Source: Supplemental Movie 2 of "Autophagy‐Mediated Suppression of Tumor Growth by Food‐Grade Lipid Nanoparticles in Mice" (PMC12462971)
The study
The authors make nanoparticles (FLNs) from soybean oil and monoglyceride, give them to cultured human colon cancer cells, and test where the particles go in the cell and what they do to it.

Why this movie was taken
It is part of the tracking of FLNs inside cells, in which FLNs are imaged together with one labelled organelle at a time. Here, by its caption, green is lysosomes and red is FLNs (Nile red is the FLN label named elsewhere in the paper; the lysosome dye is not named in the text available). A companion movie uses the same colours with lipid droplets in green, and the frames carry no organelle label, so the identity of green rests on the caption. The cells are probably Caco-2; the line, FLN dose and time of FLN addition are not stated for this movie. Single-panel confocal view, 73 frames; the printed clock runs from 18:01:35 to 22:28:01, about 4 h 26 min (on average about 3.7 min per frame). Scale bar 25 µm.

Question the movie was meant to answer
Do FLNs and lysosomes occupy the same places in the cells over these hours, and if so, when and to what extent?

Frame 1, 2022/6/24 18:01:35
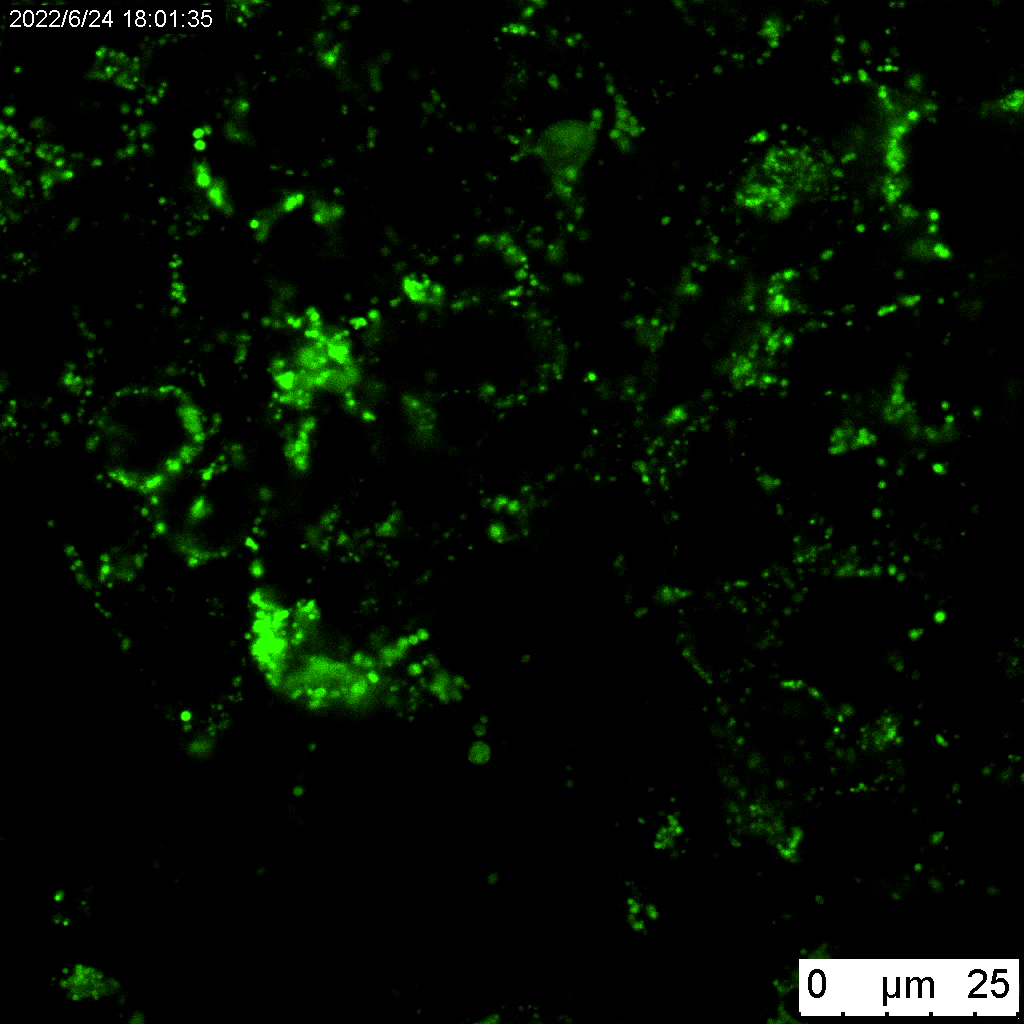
These are human colon cancer cells, probably Caco-2, growing as a sheet around a gap, and their lysosomes are the labelled compartment according to the caption. Lysosomes are acidic, enzyme-filled organelles that receive endocytosed cargo from late endosomes. In other cells, motors carry them along microtubules between the periphery and the perinuclear region, and lysosomal acid lipase breaks down delivered triglyceride. An oil-and-monoglyceride particle taken up by endocytosis could therefore end up here, but it could also escape, fuse with membranes or feed lipid droplets. The experiment asks whether FLN signal enters these compartments, and when.

At this moment the lysosomal system is populated, with no detectable FLN signal in it. Particles may not have been added yet, or may be below detection. Marker-positive puncta, mostly about a micrometre or less across, scatter through the cytoplasm and line unlabelled rounded areas that are probably nuclei, one almost completely ringed. Cells differ strongly: two hold dense, partly merged clusters, suggesting a larger or more strongly stained lysosomal pool, while neighbours have sparse puncta. A few bodies stain diffusely and may be swollen compartments or damaged cells. Lipid droplets could look similar, so shape alone does not confirm lysosomes. This gives a baseline for later overlap.

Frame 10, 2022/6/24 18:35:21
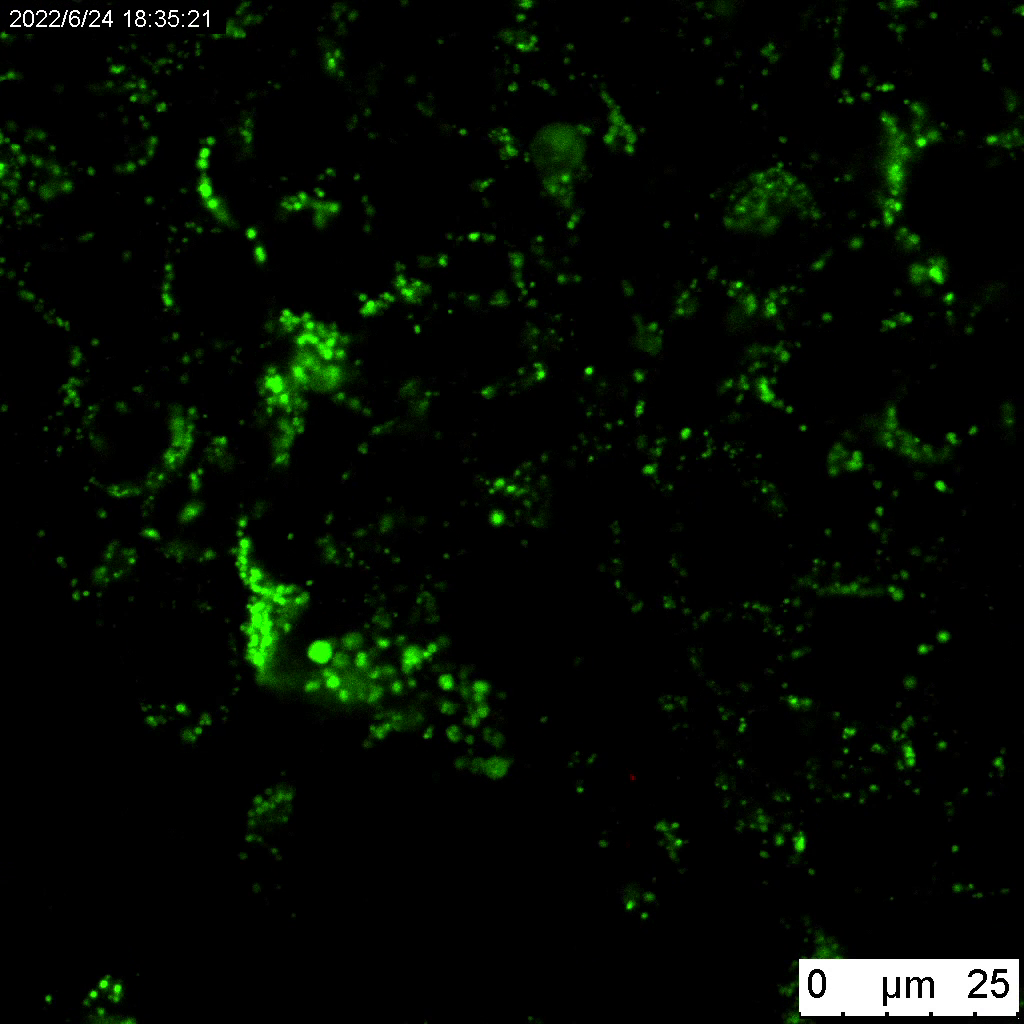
One cell beside the gap is rearranging its marker-positive compartments before any FLN accumulation is visible. What looked like a partly merged mass shows as separate round bodies from 18:05, and these spread toward the gap over the next half hour. The whole sheet changes brightness between the first two time points, so a shift in focus may account for much of that first separation. One body brightens and becomes clearly dominant from about 18:24, growing only modestly, from about 2.3 to 2.7 µm, while most others keep their size. Fusion between lysosomes, or swelling as they take up water, could produce this, but no single fusion event can be followed. Lipid-droplet growth would look similar. The adjoining dense cluster keeps its small, packed puncta, so this is local rather than a general response.

Elsewhere puncta shift position but stay small. A new group appears in the gap, probably from a cell spreading in or entering the focal plane.

The FLN channel now shows one faint speck near the gap, apart from any marked compartment. It could be a particle or noise, and is not evidence of lysosomal delivery.

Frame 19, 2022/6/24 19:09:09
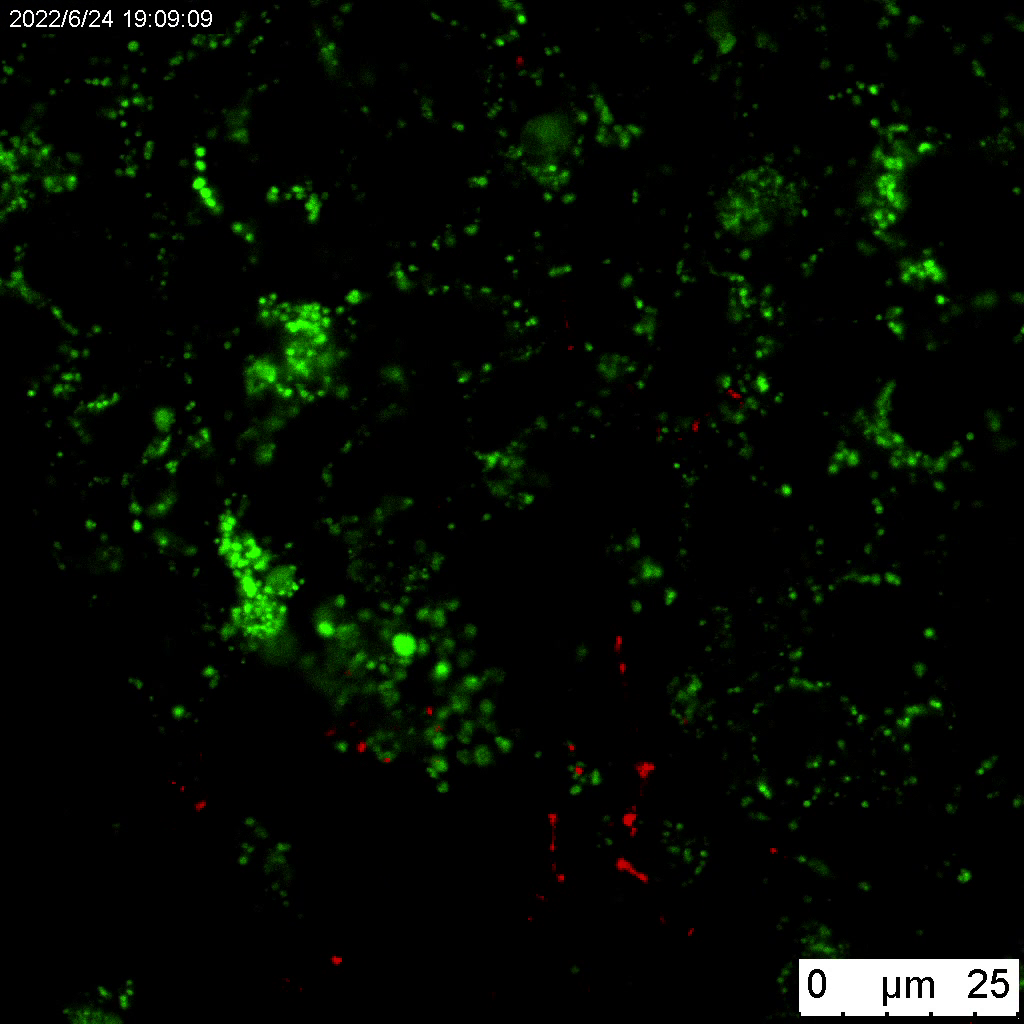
FLNs are now reaching the cells, gathering mainly at the gap edge and largely outside marker-positive compartments. Signal is sparse at 18:46, forms a short row by 18:54, and by 19:09 includes bright patches and broken lines several micrometres long. Those are far larger than single nanoparticles, so they are probably clusters, or FLN lipid held along cell margins that are themselves unlabelled. Because this accumulation surrounds the position of the 18:35 speck, that speck now looks more likely to have been real.

A few FLN specks lie beside or among marked puncta, including at the gap-facing side of the remodelling cell, and fewer lie deeper in the sheet. Touching in one optical plane does not show that they are inside lysosomes; surface binding or early endosomes fit equally well.

The remodelling cell gains a second large body by 18:46, while the first dims and shrinks after about 18:57. Fusion, loss of contents or drift out of focus could explain this. Since enlargement preceded visible FLN accumulation, FLN loading is not its evident cause.

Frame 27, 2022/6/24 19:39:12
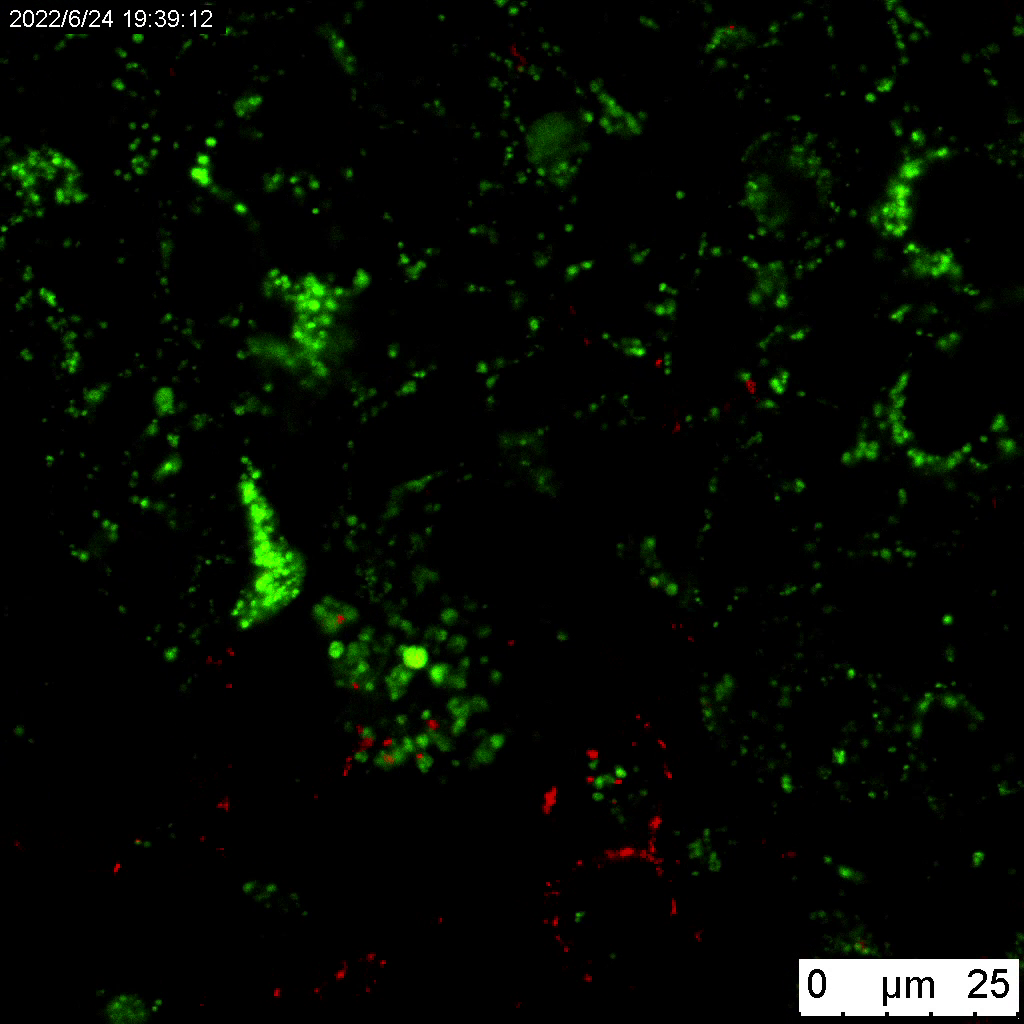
FLNs now trace what is probably a cell border, while FLN signal begins to appear in marked compartments. The coarse patches and lines of 19:09 break into smaller pieces, and by 19:39 specks form a broken outline about 14 µm across, with a few marked puncta inside. So the "gap" is probably not all empty: part of it seems to hold a cell with few marked compartments in this plane. Membrane-bound particles or peripheral endosomes would both look like this.

In the remodelling cell, specks increase among the large bodies on its gap-facing side. Its dominant body gains FLN-channel signal from about 19:20, clearly by 19:39, roughly half an hour after FLNs gathered at the cells. Equally bright bodies showed none before FLNs arrived, so simple spill-over is unlikely. Endocytic delivery would fit; so would dye alone, since Nile red can pass from other nanoparticles into cells by contact, without endocytosis [PMC4355425].

The neighbouring dense cluster tapers into a wedge, probably as its cell changes shape, and also begins to gain weak FLN-channel signal from about 19:31. About 85% of the clear FLN signal remains outside marked compartments.

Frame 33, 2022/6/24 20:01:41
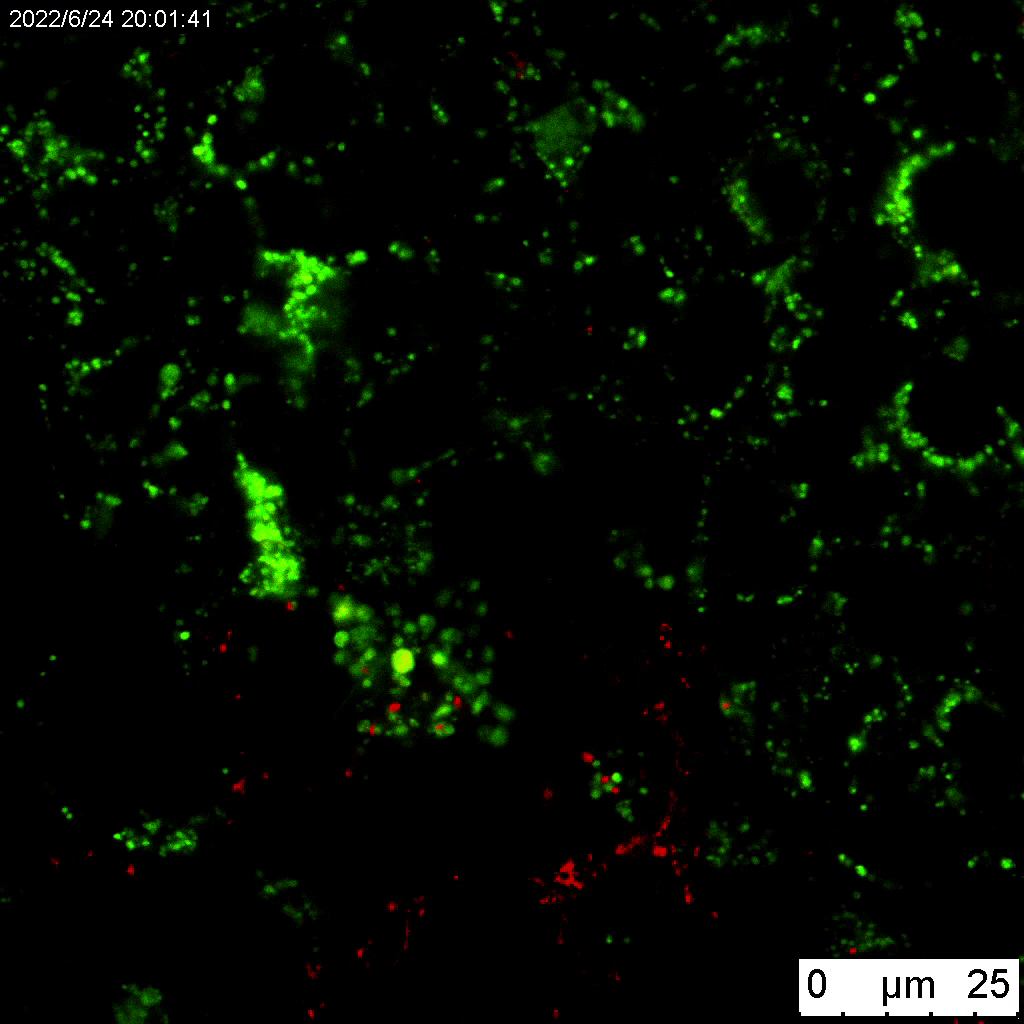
FLN signal is entering marker-positive compartments of several cells, most strongly in the remodelling cell. Its dominant body gains steadily through 20:01. A second body, at the side facing the dense cluster, had an FLN speck on it at 19:39 to 19:42; the speck then lay beside it, and by 19:57 the body was brighter in both channels. Delivery of FLN lipid, or of Nile red alone, would fit.

The dense cluster now carries weak FLN-channel signal over about two fifths of its marked area, clear from 19:46, and one cell far from the gap begins to gain it too. Some compartments gain much more than others of similar marker brightness, which argues against spill-over. Spread over many packed puncta, this looks less like a few particles than like dye or lipid reaching the compartments generally. About 30% of the clear FLN signal now lies in marked compartments, against about 10% expected by chance placement, so most is still outside.

The cluster broadens from a wedge into a column, with FLN specks at its gap-facing end from about 19:50. The 14 µm outline loses its lower part as a compact patch forms by 20:01, suggesting that margin-held lipid is regrouping or the cell is moving. A marked group also emerges in the gap, probably belonging to another cell there.

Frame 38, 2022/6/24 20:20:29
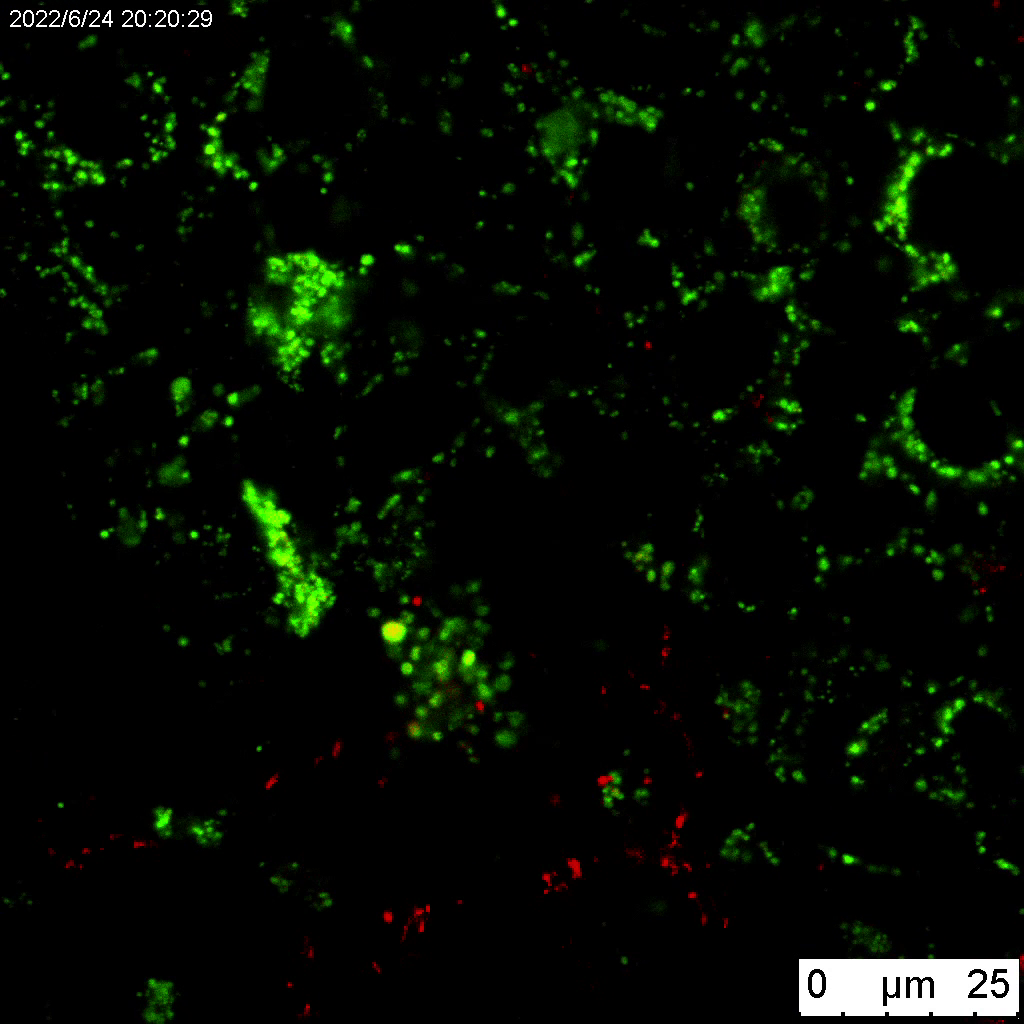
FLN signal keeps building in marked compartments of several cells, now about 38% of the clear FLN signal. In the remodelling cell, the dominant mixed body persists through 20:12, then is gone from its place at 20:16, while the body facing the dense cluster becomes dominant. That second body had alternated between sharp and soft since 20:01, so movement through the focal plane is the likeliest reason for the exchange; fusion or emptying is possible, and no transfer between the two was seen. On the gap-facing side, separate FLN specks become fewer as a rounded body there turns mixed and faint FLN signal appears among its neighbours. Uptake into lysosomes would do this, as would Nile red partitioning into their lipid.

The dense cluster thins and leans toward this cell, keeping its weak FLN-channel signal. Another cluster farther from the gap opens into a rounded group of distinct bodies and begins to show such signal in a few of them. A small group in the gap is briefly strongly mixed at 20:09, then less so.

FLN specks also appear deeper inside the sheet. Most of the brighter FLN signal still lies along margins, where the branched patch breaks into coarse pieces.

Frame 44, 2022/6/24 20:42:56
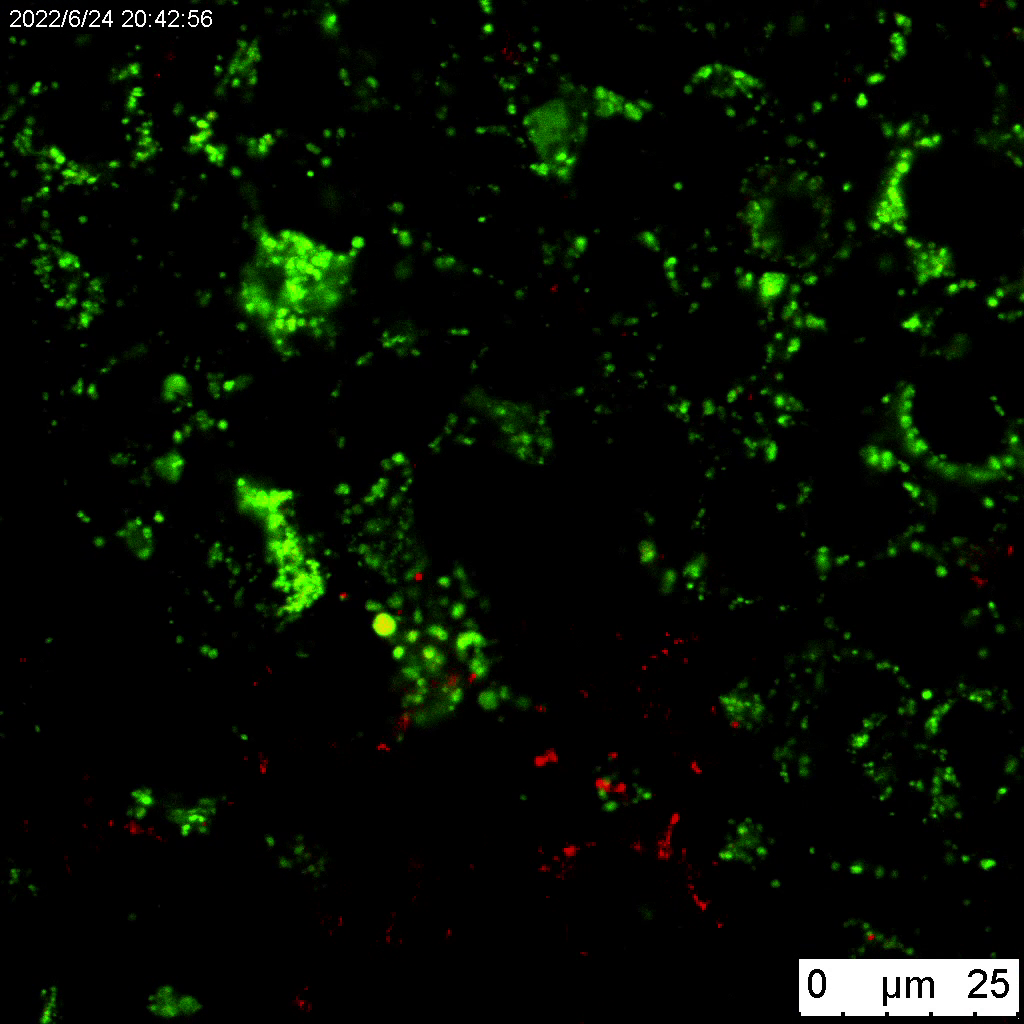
FLN signal in marked compartments rises only slowly now, to a little over 40% of the clear FLN signal. In the remodelling cell, the dominant mixed body gains slightly more FLN signal and, slightly elongated until about 20:31, is round by 20:35. A swollen compartment or completed fusion would round up like this, as would a lipid drop under surface tension, so shape cannot settle its identity. An FLN speck stays within a few micrometres of it without merging, so proximity does not lead quickly to delivery.

On that cell's gap-facing side FLN specks are again distinct, so the decline at 20:20 was not lasting clearance into lysosomes. The small group in the gap loses and regains its overlap within minutes, as particles moving past or above its compartments would do.

The dense cluster bends at its far end and keeps weak FLN-channel signal over about half its marked area, while a speck lies between it and the remodelling cell. The cell far from the gap holds a similar level, so presence of the signal does not depend on lying at the gap. In the gap, coarse margin pieces fade while patches form beside marked groups, probably as FLN lipid regroups or cells move.

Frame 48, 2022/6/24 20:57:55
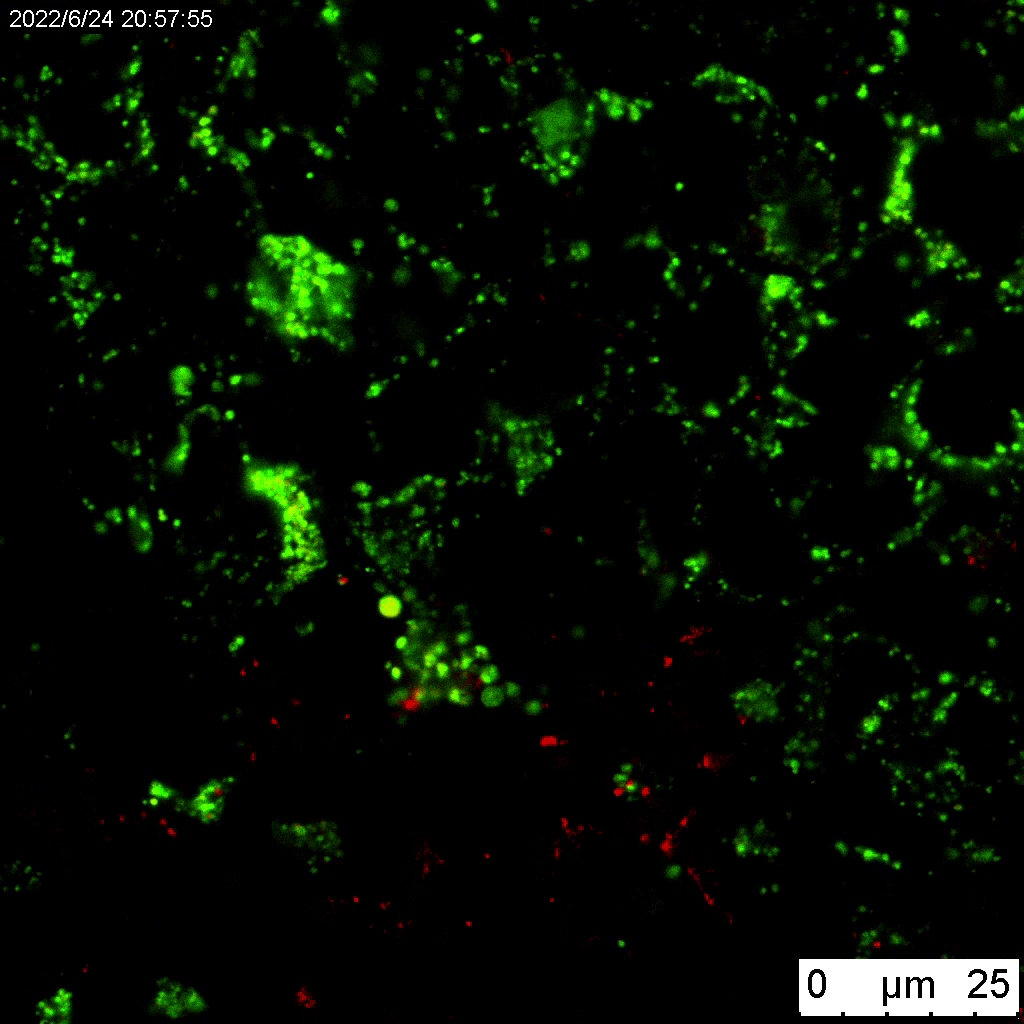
FLN signal in marked compartments strengthens across several cells, and by 20:50 about half of the clear FLN signal lies in them. The dense cluster's weak signal increases, with distinct mixed points among its packed puncta at 20:54 and 20:57, and the cell far from the gap gains as well. Continued delivery to lysosomes would do this, as would Nile red spreading through cell lipid. The signal outside falls over the same minutes, which would fit movement inward, although a focal shift could change both. In the gap, marked groups hold FLN specks within their outlines.

In the remodelling cell the dominant body persists, but its FLN signal is about 15% lower by 20:57, so this body is not loading further. At its gap-facing edge, FLN specks gather into a bright patch by 20:54, and a marked body beside the patch becomes strongly mixed in the same frame, the closest the frames come to local delivery, though no entry is seen.

Near the dense cluster's far end, a marked body stretches into a curved strand about 7 µm long, without detectable FLNs. Lysosomal tubulation is possible, as are aligned compartments in a thin process. The brightest FLN patches remain outside.

